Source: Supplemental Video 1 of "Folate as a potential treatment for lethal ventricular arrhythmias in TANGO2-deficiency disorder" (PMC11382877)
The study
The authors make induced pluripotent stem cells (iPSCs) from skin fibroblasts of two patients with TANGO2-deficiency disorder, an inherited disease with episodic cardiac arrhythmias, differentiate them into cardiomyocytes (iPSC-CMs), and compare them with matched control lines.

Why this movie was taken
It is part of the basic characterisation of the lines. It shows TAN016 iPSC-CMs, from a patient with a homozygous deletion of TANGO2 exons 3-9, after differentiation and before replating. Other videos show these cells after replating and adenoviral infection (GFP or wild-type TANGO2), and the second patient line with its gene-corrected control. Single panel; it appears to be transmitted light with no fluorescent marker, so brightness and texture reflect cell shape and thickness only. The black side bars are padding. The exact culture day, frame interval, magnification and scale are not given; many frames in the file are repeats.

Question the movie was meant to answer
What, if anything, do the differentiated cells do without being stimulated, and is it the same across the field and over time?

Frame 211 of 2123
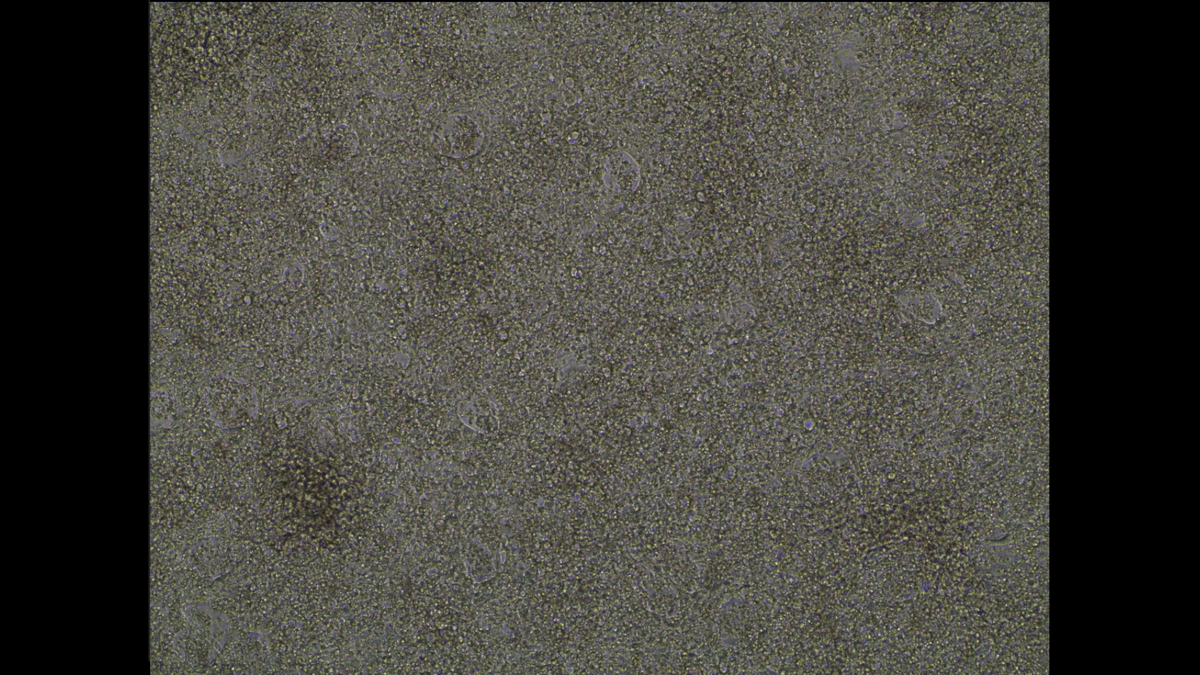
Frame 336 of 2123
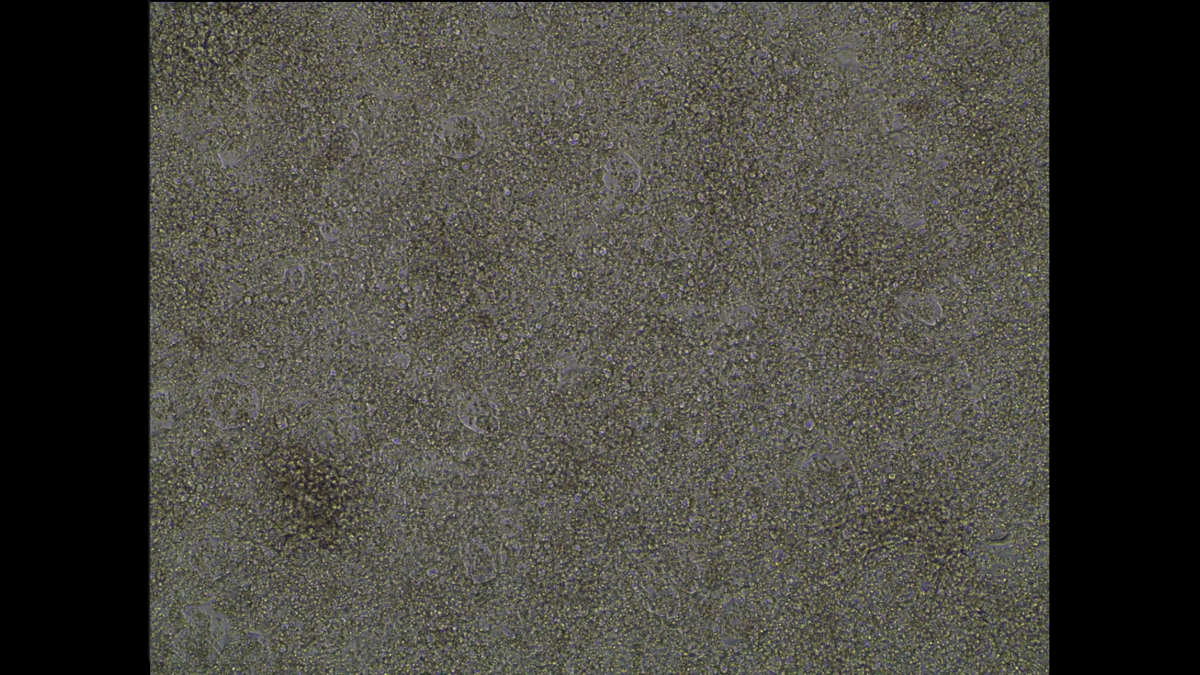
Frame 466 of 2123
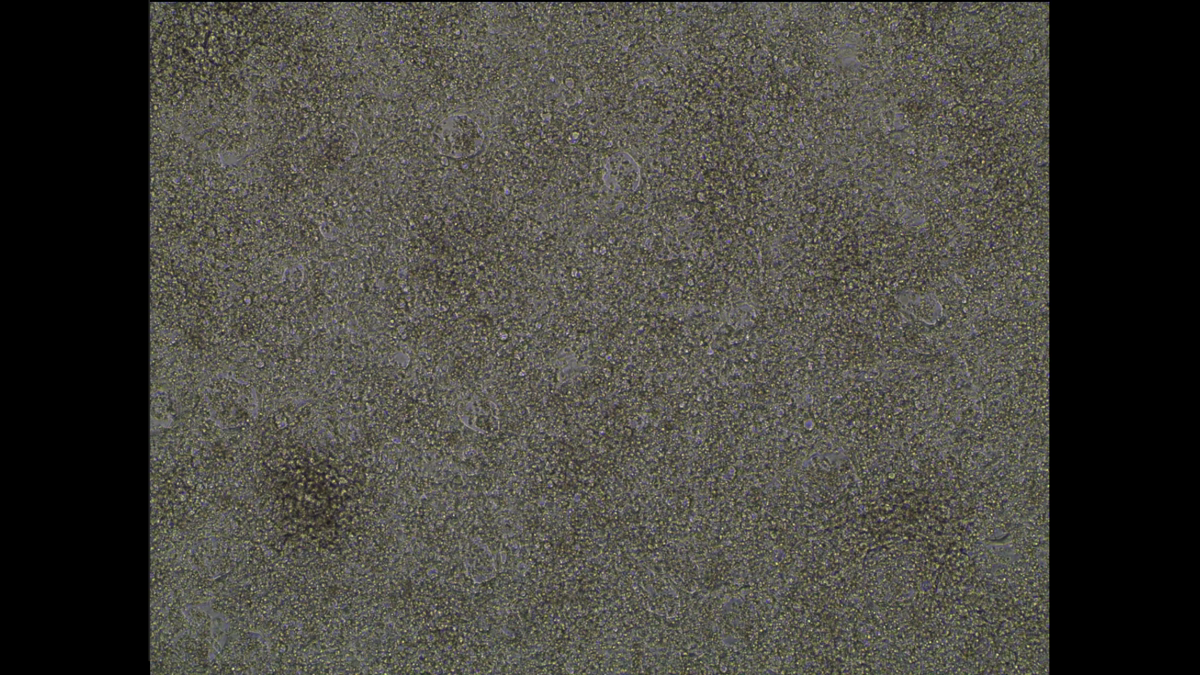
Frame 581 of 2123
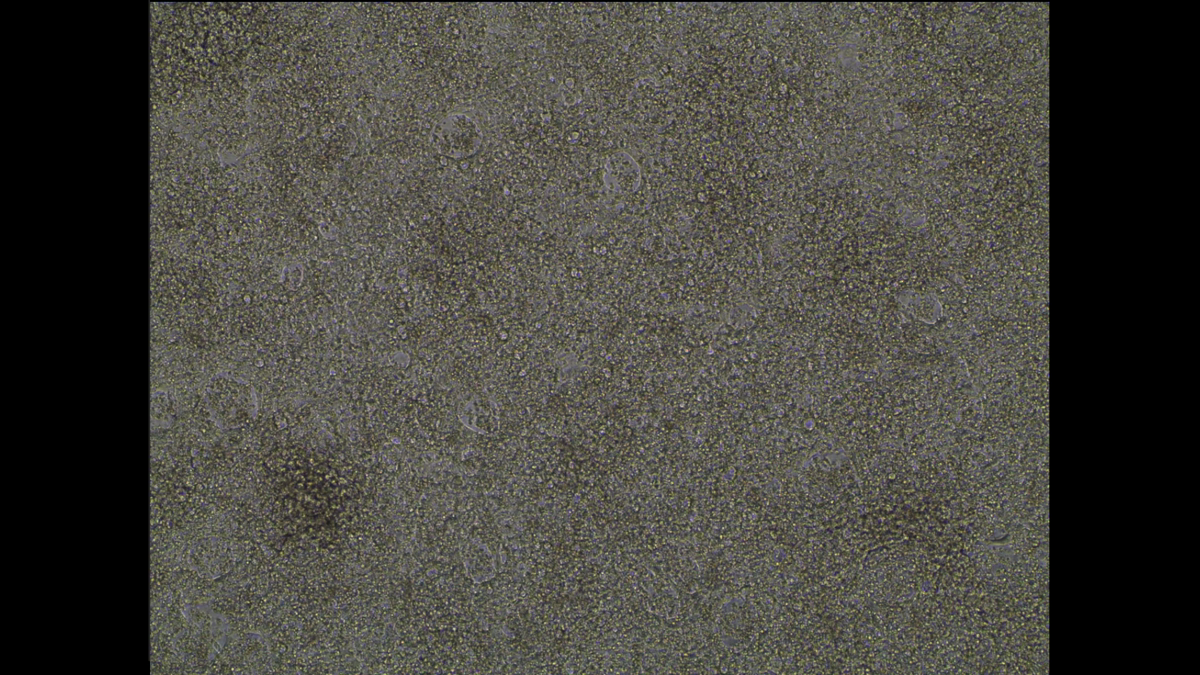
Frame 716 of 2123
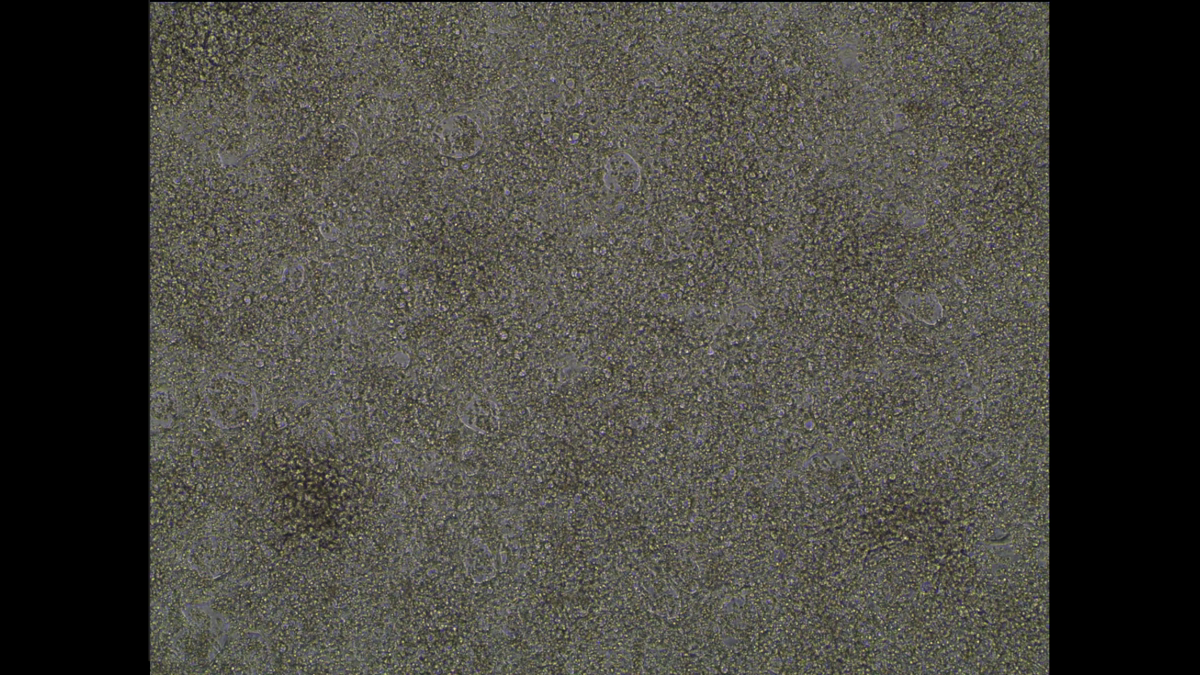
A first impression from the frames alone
The apparent pacemaker may itself be a reentrant wave just outside the view. From the notes: the orderly beat interval (about 48-60 frames) matches the full-turn period (about 56-60), and no point of origin is seen inside the field. The entry point moves between the right-hand mound, the lower edge (frames 485, 821) and the upper-right corner (373, 1241). Established knowledge: a wandering rotor emits regular waves whose arrival direction drifts, and its period is set by tissue recovery; an unrelated pacemaker has no reason to match. Inference: orderly and circling spells could be one rotor whose core moves out of and into view, rather than two processes. This would change the reading from paced rhythm with bouts of reentry to near-continuous reentry. It competes with the protected-pacemaker reading.

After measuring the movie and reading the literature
Steady beat source separate from drifting spiral waves
In one sheet of patient-derived heart cells, all 16 beats between bouts of circling entered from the lower right on a common schedule, while the circling waves drifted the other way in all 8 bouts, so the regular beat is probably not the same wandering spiral temporarily out of view.

First, what could not be tested. No movie shows the whole well, so the origin of the orderly beat is unseen, and a second reentry anchored outside the view cannot be excluded. All evidence on direction and drift comes from one field of one culture.

The unstimulated TAN016 sheet does two things: orderly waves sweep across it, and in bouts a wave circles inside the field. The question was whether the orderly waves come from that same circling wave, moved out of sight.

The reader's period match holds roughly. The sheet's main period is 54.2 file frames and the longest bout turns about every 58-59; two shorter bouts gave 49-50. With about eight true images per beat, a perfectly regular synthetic beat shows intervals of 46-64, so agreement of ranges is weak evidence. The gene-corrected TAN002 sheet, which repeats the same pattern each beat, has a 53.8-frame period.

The wandering entry point does not hold. Without choosing beats by direction, 16 of 16 detected outside bouts arrived from the lower right, though one fit was poor. Four folded windows agree. The shifted entries cited lie inside circling bouts.

The paths of the bouts point the same way. In 8 of 8 the centre of activity moved up-left; the same measure in orderly spells moved oppositely. After 7 of 7 completed bouts the first beat outside a bout came from the lower right, with two of these weaker. In the clearest, circling was last seen at the top edge near frame 1945, yet the next wave entered from the lower right near 1957. A rotor waiting beyond the top edge should have sent it from the top. The 16 beats also keep one clock to 3.3 frames; random phase resets at bouts matched this in 0.03% of simulations, although an earlier, direction-selected test gave only 2-3%. I set bout limits by eye.

The best reading is a stationary source beyond the lower-right corner whose waves sometimes break and start mobile reentry. That it is a focal pacemaker is inferred. Faster wave trains push spirals to a boundary in simulated ventricle, but our turn times do not establish that the source is faster, so this mechanism stays open. Nothing here tests a role of TANGO2; the second patient's sheet behaves differently, with changing sources and periods.

The source paper gives field potentials and no wave maps. Focal and reentrant activity in unstimulated sheets is known from rat monolayers. This is a new instance of a known kind.

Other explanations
(a) The reader's single rotor, core leaving and re-entering: about 5%. For: similar periods; unseen origin. Against: 16/16 fixed arrival, 7/7 return to the lower right, 8/8 opposite drift, kept clock. During bouts arrival does shift, with lower-right fits of 21 to 63 deg at 1680-1842, which shows the visible rotor driving that area but not the orderly beats.
(b) A separate reentry anchored outside the lower-right corner: about 15%. It would be equally stationary and regular; planar fronts cannot exclude it. The test needed, a map of the whole well, cannot be run here. Against only: the corrected TAN002 sheet beats at 53.8 frames with the same pattern each time (lag correlation 0.85), so this interval does not require a rotor; its own source was not located and its plane fits are poor (R2 up to 0.24).
(c) Arrival direction produced by mechanical pulling: about 3%. Strain rate and speed agree; no voltage or calcium signal exists to test it.
A protected pacemaker and one simply not reached by the bouts' waves are not separated.

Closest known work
Nearest opened: PMC4452796, neonatal rat monolayers with spontaneous focal activity and spontaneous reentry. Same: both behaviours in unstimulated sheets. Different: reentry there is >3 Hz against about 1 Hz focal; here turn and beat periods are within about 10%; human patient cells. 
Opened: PMC7691998, simulated human ventricle; trains faster than the spiral push it to the boundary. Same: drift away from the source. Different: imposed pacing, simulation; our period difference is not secure.
Opened: PMC11382877, source paper, no spatial analysis.
Abstract only: PMC7070090, reentrant waves in hiPSC-CM rings; PMC10850789, travelling waves in closed loops.
Left as new: one example in TANGO2-deficient cells of bouts of mobile reentry between beats of a steady out-of-view source. One search found no TANGO2 reentry paper; open titles and abstracts only.

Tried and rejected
Measurements against or unhelpful to my reading: single-beat phase gradients gave scattered directions (strain sign is patchy, rejected). Hilbert-slope periods gave 54-65 in orderly controls, and far-left tissue held 54 while other areas gave 59-66 (unreliable). Two shorter bouts turned at 49-50 frames, faster than the 54-frame beat, against a simple faster-source-pushes-slower-spiral account. Only 11 of 40 detected beats reach R2 0.8, 9 of them lower-right; at R2 0.7, 14 of 18, the other four all inside bouts. Circle fits could not place the source. Interval modulation over 4-5 beats: similar in size to the sampling control. s056 changes source and period (about 70, then 37 frames), so one stationary source is not general to patient cells.

